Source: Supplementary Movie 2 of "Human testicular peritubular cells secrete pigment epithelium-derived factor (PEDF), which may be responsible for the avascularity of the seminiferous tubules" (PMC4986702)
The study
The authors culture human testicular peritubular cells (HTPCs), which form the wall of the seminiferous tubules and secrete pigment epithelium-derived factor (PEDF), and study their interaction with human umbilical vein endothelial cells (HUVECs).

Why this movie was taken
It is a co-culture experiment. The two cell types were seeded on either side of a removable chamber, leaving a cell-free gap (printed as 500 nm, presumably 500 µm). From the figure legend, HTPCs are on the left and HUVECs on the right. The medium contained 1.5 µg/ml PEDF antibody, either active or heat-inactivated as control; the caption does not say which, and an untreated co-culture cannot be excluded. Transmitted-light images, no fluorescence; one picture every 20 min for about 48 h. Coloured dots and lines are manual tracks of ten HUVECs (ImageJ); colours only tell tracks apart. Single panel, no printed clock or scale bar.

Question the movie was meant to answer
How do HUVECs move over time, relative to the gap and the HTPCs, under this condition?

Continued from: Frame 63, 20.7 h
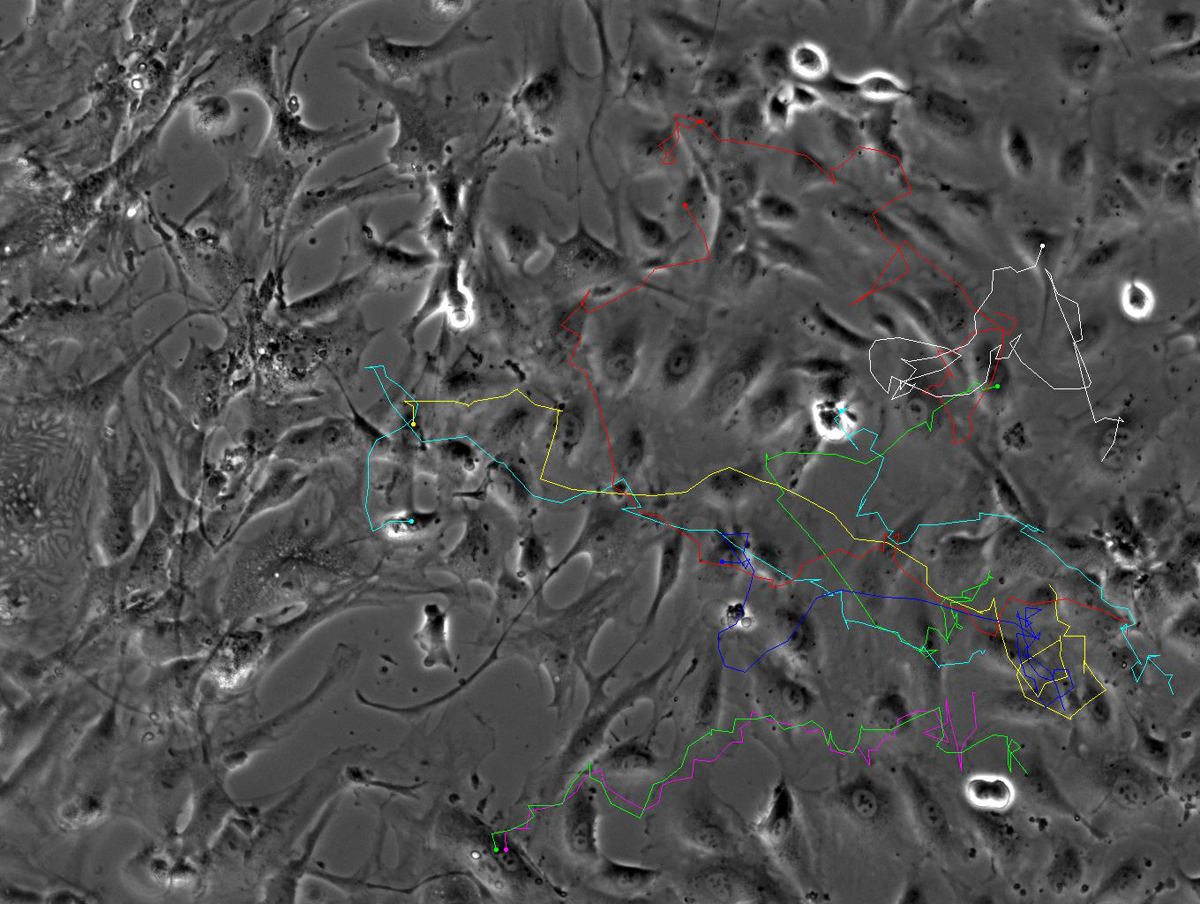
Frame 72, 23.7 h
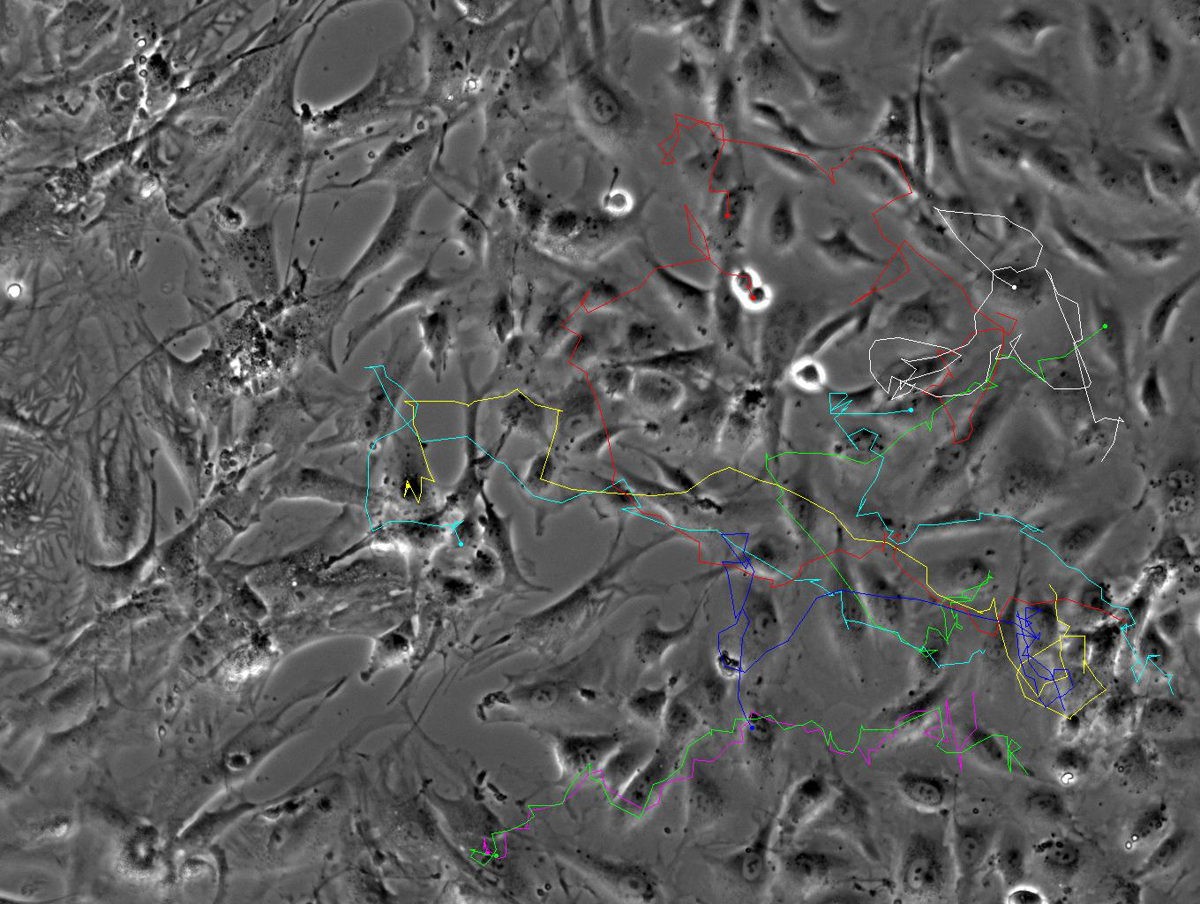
The endothelial layer stops advancing and is increasingly remodelled by division and shuffling in place. The evenly spaced row of flat HUVECs breaks up: one untracked cell there rounds by 21.3 h, shows two lobes by 22.0 h and is replaced by smaller, crowded cells by 22.7 h. Farther up, a tracked interior cell detaches from its neighbours' pace, rounds by 23.3 h and is two-lobed at 23.7 h. Division now adds cells where little free space remains. The blebbed-looking cell beside a tracked HUVEC gives way to flat cells by 22.0 h, so it more probably re-spread or divided than died.

Tracks have no common heading. The two-nucleus cell stalls at the HTPC side, two rear cells move away from it, another loops back, and an interior cell slides parallel to the border. The leader backs off slightly. The first escapee's tracked daughter rounds briefly near 21.3 h and is flat by 22.0 h; coming only about 3.7 h after its birth, this is probably a passing loss of adhesion, not another division.

HTPC processes further narrow the lower pocket, yet bare patches open at the contact zone, probably through contraction. Stalling at contact fits crowding and does not reveal PEDF's role.

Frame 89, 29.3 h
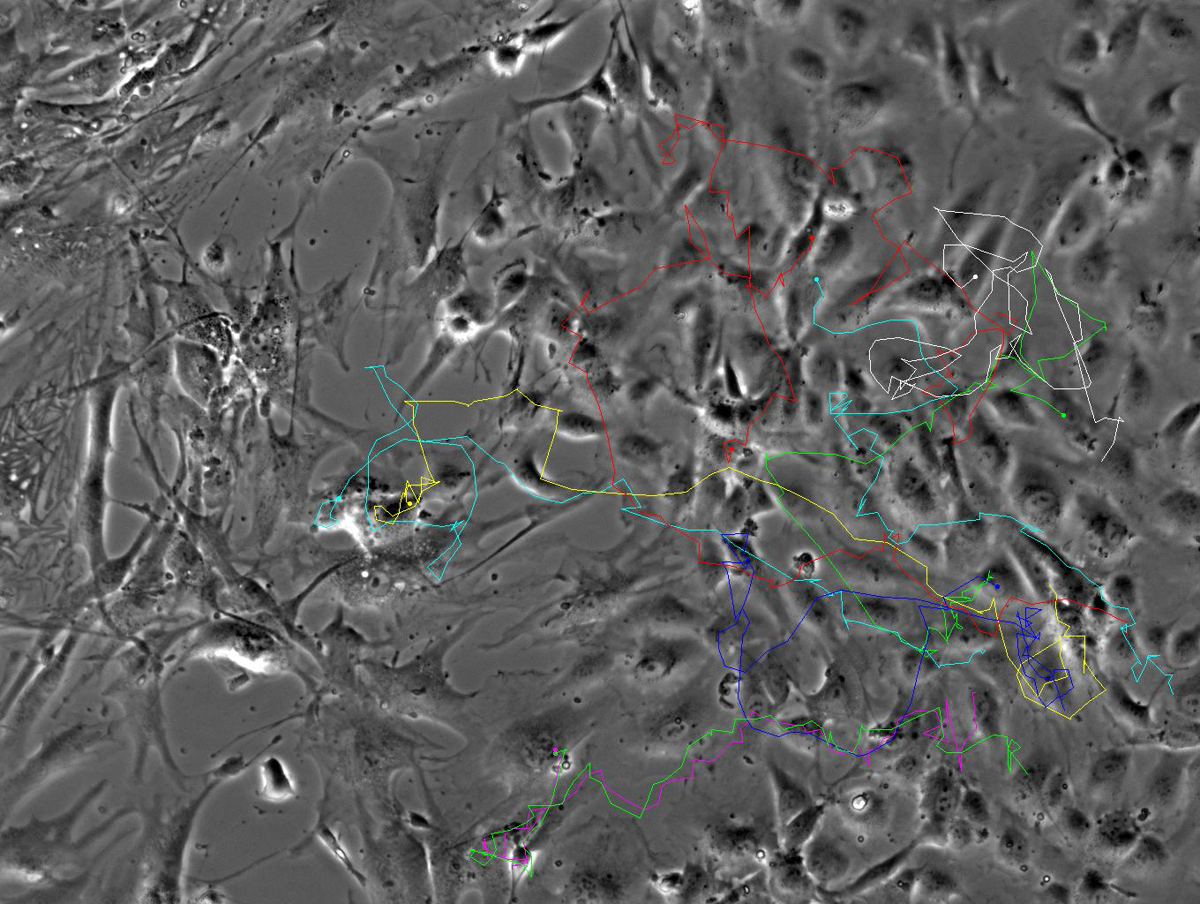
The HUVECs now mostly circulate within a crowded layer, and some gather into local clusters. The leader loops around the nearly stationary first escapee at the HTPC contact, ending in a compact, bright knot, while that escapee's former partner runs rearward almost to where it began.

The two-nucleus cell probably divides. It balls up into one large round body at 25.3–26.0 h, a separate dark cell lies beside it at 26.3 h, and both tracks then follow a re-spread cell that moves back into the sheet by 28.3 h. That fits both nuclei entering one mitosis, but the split itself is partly hidden at the field edge.

The interior cell that was two-lobed at 23.7 h spreads, then travels into a group that contracts into a bright, branching cord by 28.3 h and partly loosens by 29.3 h, with neighbours pointing toward it. Cell-cell adhesion and contractile pull are likely; one transient cord is not evidence of tube formation.

Division occurs on both sides. One untracked HUVEC is round at 24.7 h and split by 25.7 h; deep in the HTPC layer a broad cell rounds by 28.7 h on long retraction fibres, is two round daughters at 29.0 h, and these stretch out along the same axis by 29.3 h. Flat cells cover much of the lower pocket, but HTPCs stretch around other bare spaces, where one cell stays rounded for over 3 h, perhaps detached or dying. PEDF's role is still unresolved.

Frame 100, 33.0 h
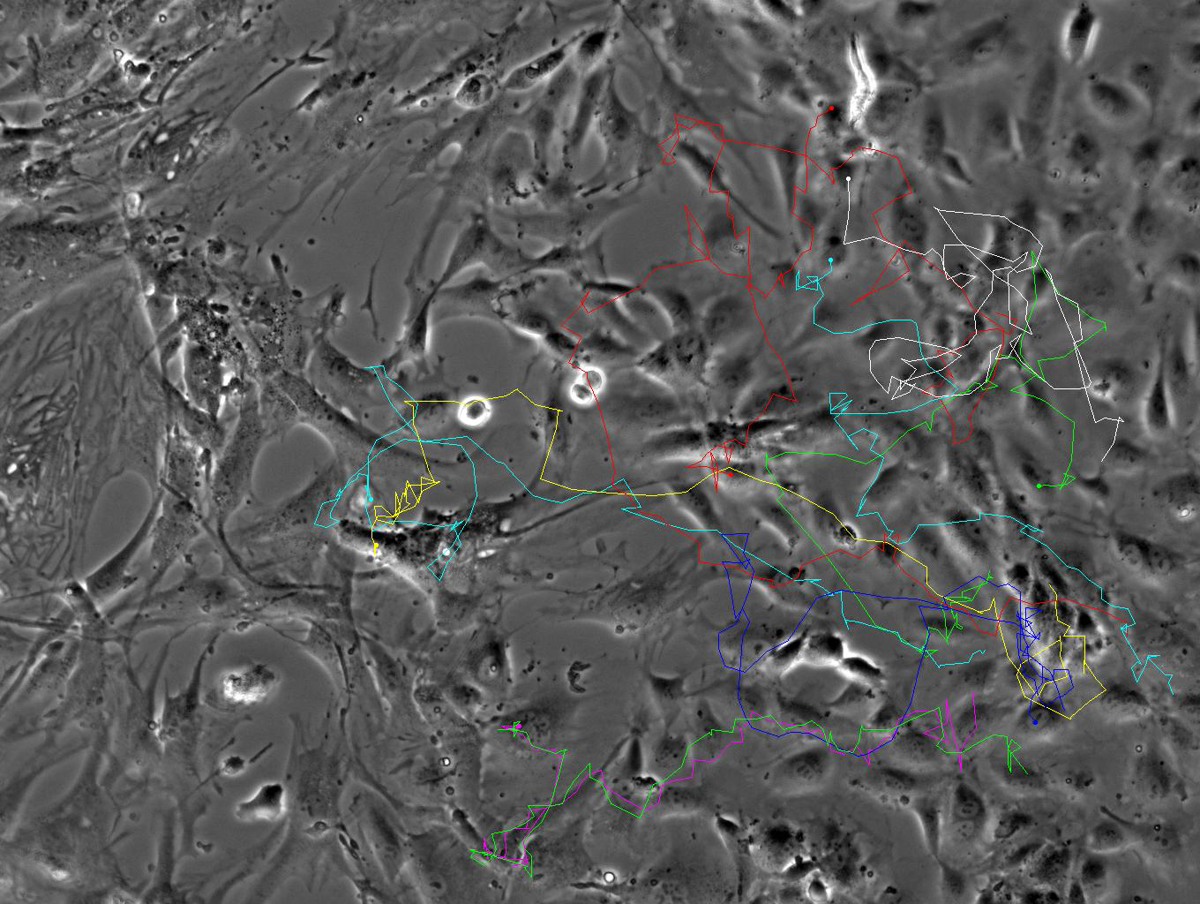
The HUVECs keep reorganizing locally, with no renewed advance: cells bunch, pull apart and divide within a layer that still touches the HTPCs. The leader's and first escapee's tracks change places inside their knot at the contact, which stays compact until about 32.3 h and then flattens, so the clustering is at least partly reversible; by 33.0 h the leader's track lies on a pale, rounded body at the knot's edge. The earlier cord does not mature into a tube; its remnant spreads, then becomes a bundle of aligned spindles. A second group contracts around a clear space near the upper contact at 31.3–31.7 h and disperses, while another gathers deeper in the sheet by 33.0 h. Shifting adhesion and actomyosin tension are probable causes.

Tracks still diverge: two upper cells run along or toward the front, while an interior cell moves rearward. The cell followed by two tracks makes little progress; it is now broad, with one large, coarsely granular nucleus, as expected if a two-nucleus parent pooled its chromosomes when it divided, though ploidy cannot be seen here.

One untracked HUVEC rounds by 30.7 h and looks two-lobed by 31.3 h, suggesting division; paired round cells near the contact at 33.0 h suggest another. The HTPC layer still opens smooth-edged gaps. PEDF's role remains unresolved.

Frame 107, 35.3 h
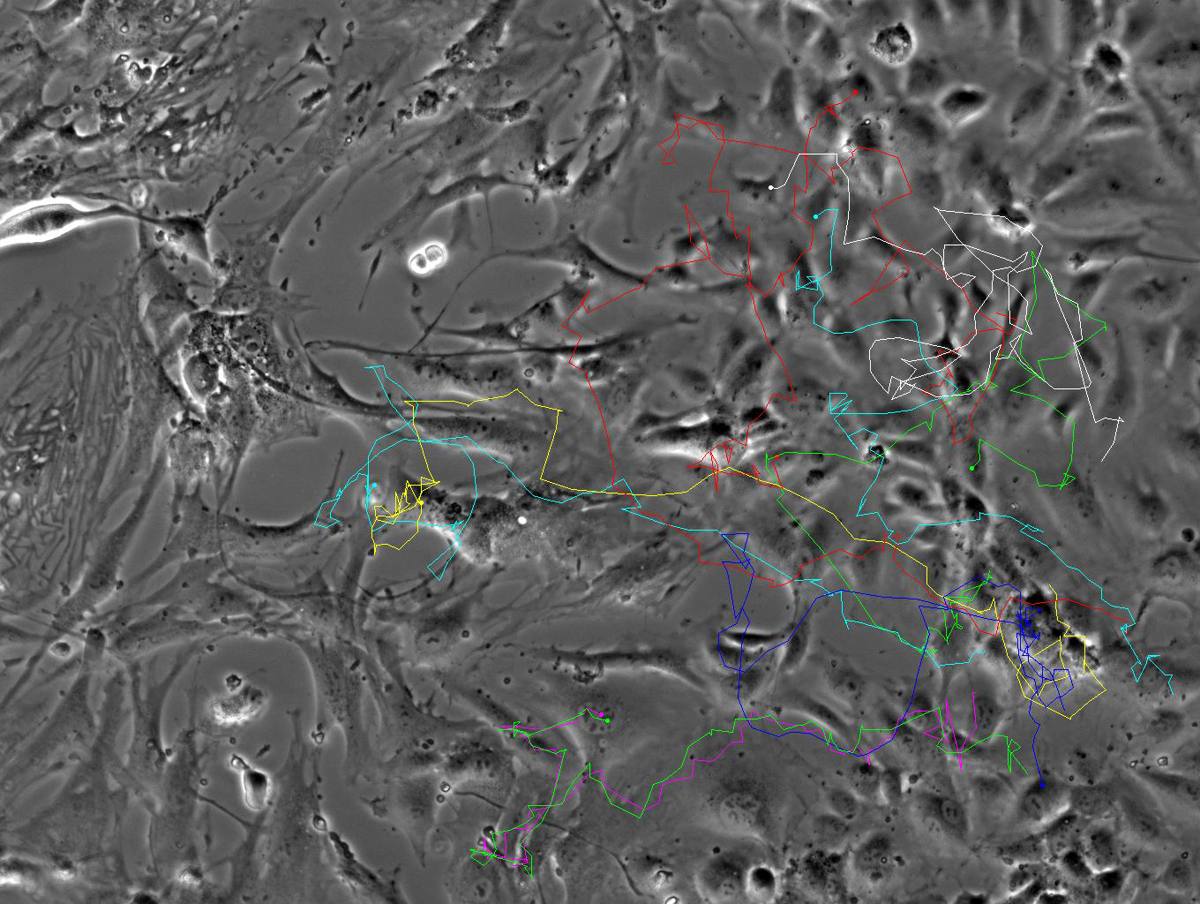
The layer near the contact loosens and divides, while long spindles replace its flatter cells; there is still no collective advance. The paired round cells give way to small, flattened cells by 33.3 h, supporting the division suspected earlier. A nearby untracked cell rounds by 34.7 h and is two-lobed at 35.0 h; another, in the upper opening, reaches that stage at 35.3 h. An isolated round cell in the bare pocket re-attaches from 33.7 h, so it was not dying, and elongated cells then cover much of that pocket.

HUVECs around the central bundle stretch into parallel spindles, probably along shared lines of tension, although the longest thin processes could be HTPC. The knot at the contact tightens again near 34.0 h around the escapee, while the leader's track stays on the pale body at its edge. That body could be a dying or detaching leader, or the track may have lost its cell. The gathered group deeper in the sheet disperses.

The twice-tracked large-nucleus cell moves rearward, while two other cells head gapward. By 35.0 h, an HTPC has contracted into a thick, refractile strand far from the HUVECs, so endothelial contact is an unlikely cause.

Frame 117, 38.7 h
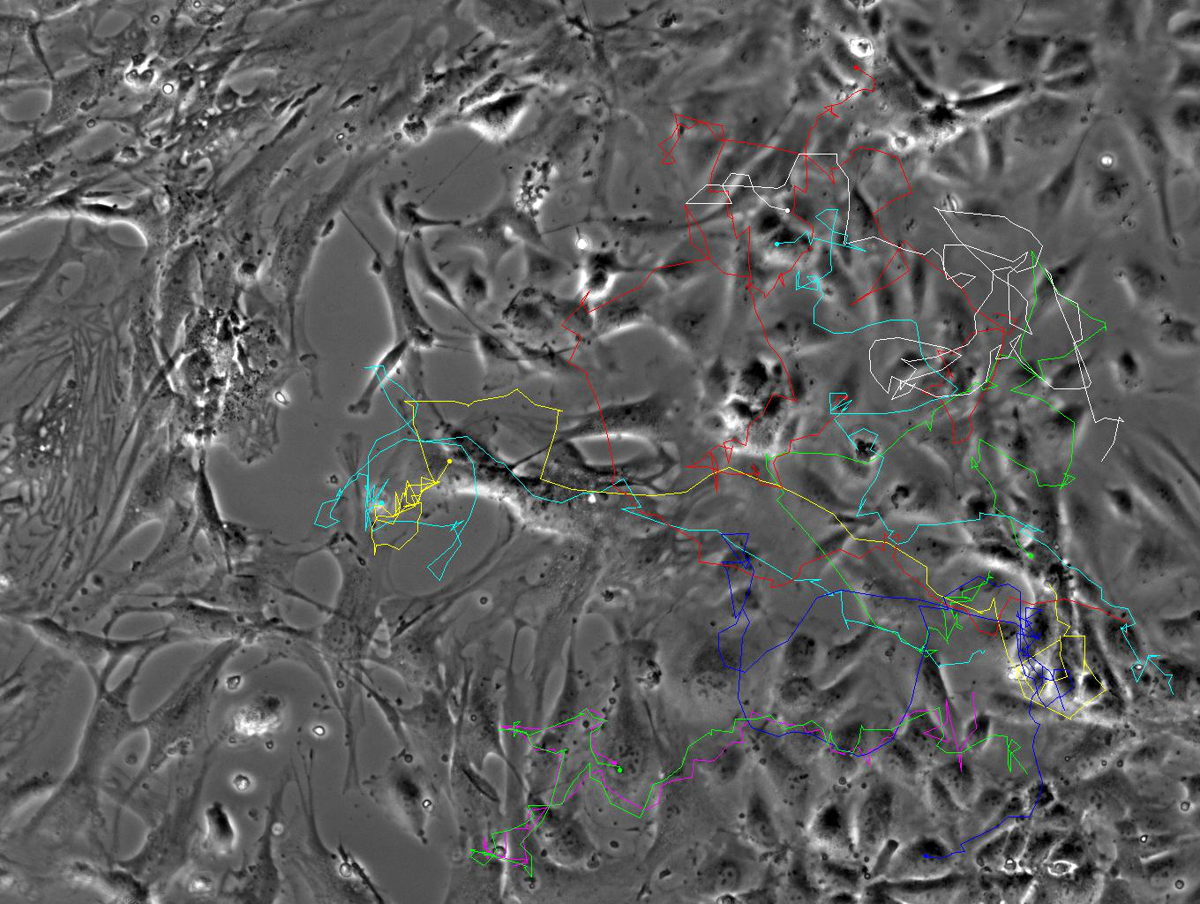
The HUVECs contract into several separate clusters as the bridged contact with the HTPCs partly reopens. The central bundle of parallel spindles shortens from 36.0 h into a compact, rough-edged knot by 37.0 h and stays clustered. A larger aggregate forms at the rear from about 36.3 h and tightens into an elongated mound, while cells in the upper sheet form a star-shaped group by 38.7 h. Cell–cell adhesion and actomyosin pull would explain this, perhaps aided by weakened substrate grip; tube lumens are not evident. Another upper cluster rounds up by 38.0 h, then loosens.

HTPC processes that crossed the middle gap disappear by about 37.7 h, leaving a smooth-edged corridor along their border, so tension probably broke or withdrew the bridges. The distant refractile HTPC thins again, so its contraction was temporary.

The two-lobed cell in the upper opening gives way to spread spindles, supporting division. Tracks remain undirected: one upper cell goes gapward, then returns, and the escapee edges away from the HTPCs. The leader's track stays behind on the pale body, now almost alone on bare substrate with no spread cytoplasm or lamella, so its small shifts should not be read as migration.

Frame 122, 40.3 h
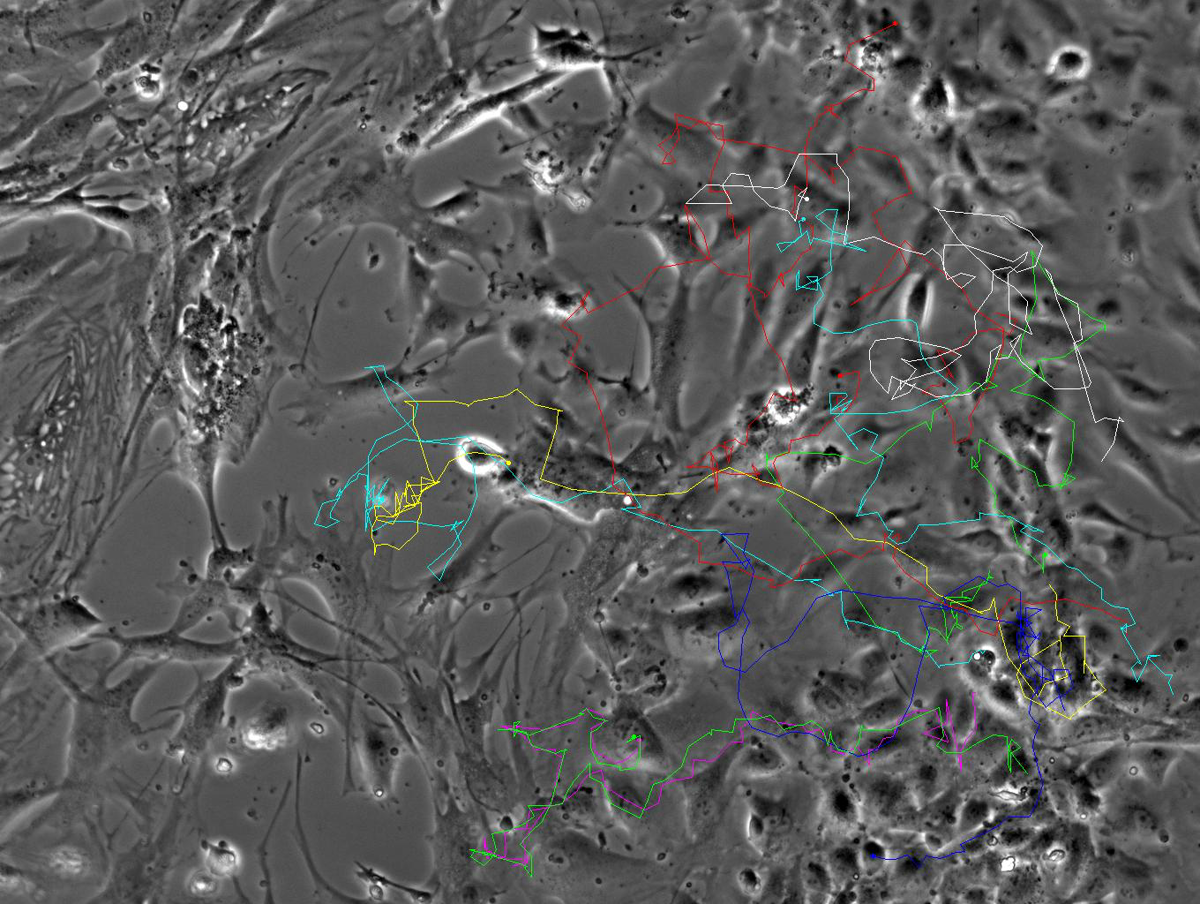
The HUVEC layer is pulling itself open around the central aggregate. The aggregate compacts from about 39.7 h into a smaller, bright, granular clump, while neighbours between it and the upper sheet stretch into long spindles converging on it and smooth-rimmed holes open between them. Contractile pull on held cell contacts explains this best, although the clump's texture could also mean some of its cells are dying. The clusters differ in stability: the upper star-shaped group disperses by 39.7 h and the rear mound loosens, so neither has become a lasting cord.

Division continues: an untracked upper-rear HUVEC is round at 39.7 h, two-lobed at 40.0 h and no longer round at 40.3 h. Another cell rounds up sharply beside the first escapee at 40.3 h, fate unknown. The escapee backs away from the HTPCs along the bundle, while its former partner turns gapward.

Bare space persists along the HTPC border, and a cell near the upper contact contracts into a thick strand. This reopening looks mechanical and does not identify the antibody condition.

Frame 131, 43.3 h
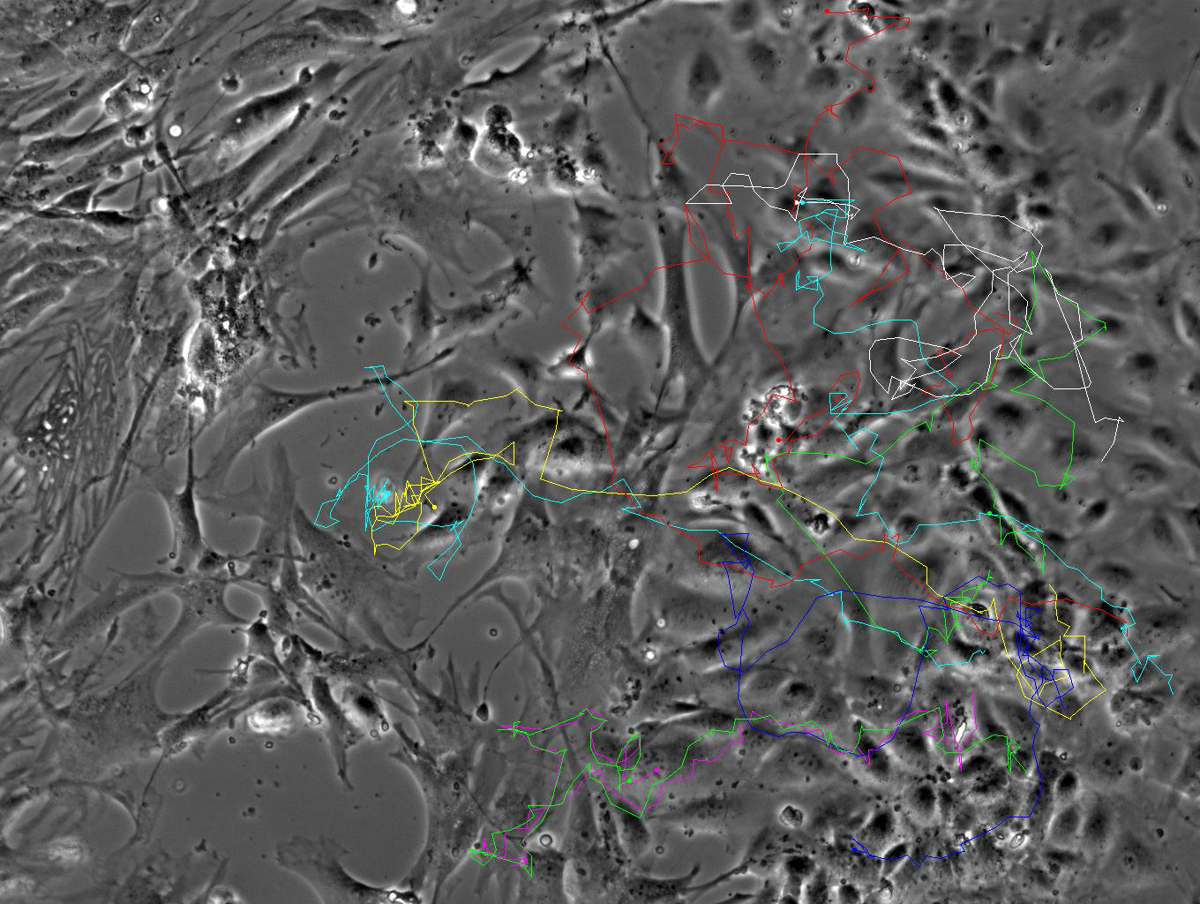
The HUVECs re-flatten over much of the sheet while the central aggregate breaks down. The spindles that converged on it loosen, and broad cells again cover most of the region behind it by 42.3–43.3 h, so the tension there was at least partly reversible. The clump itself stays refractile and swells into loose, blebbed globules by 43.3 h, strengthening the suspicion that some of its cells are dying.

The cell rounded beside the escapee divides: it is two-lobed at 40.7 h and flat by 41.3 h. The escapee's track then turns back toward the HTPCs, perhaps following a daughter. The twice-tracked large-nucleus cell makes little net movement, and no common advance resumes.

On the HTPC side, retraction continues. The thick strand near the upper contact collapses into beaded, rounded masses by 42.0–43.3 h, either dying or strongly contracted. A distant HTPC narrows into a bright column, then partly relaxes, while thin processes crossing the lower pocket withdraw and leave it wider. The antibody condition remains unresolved.

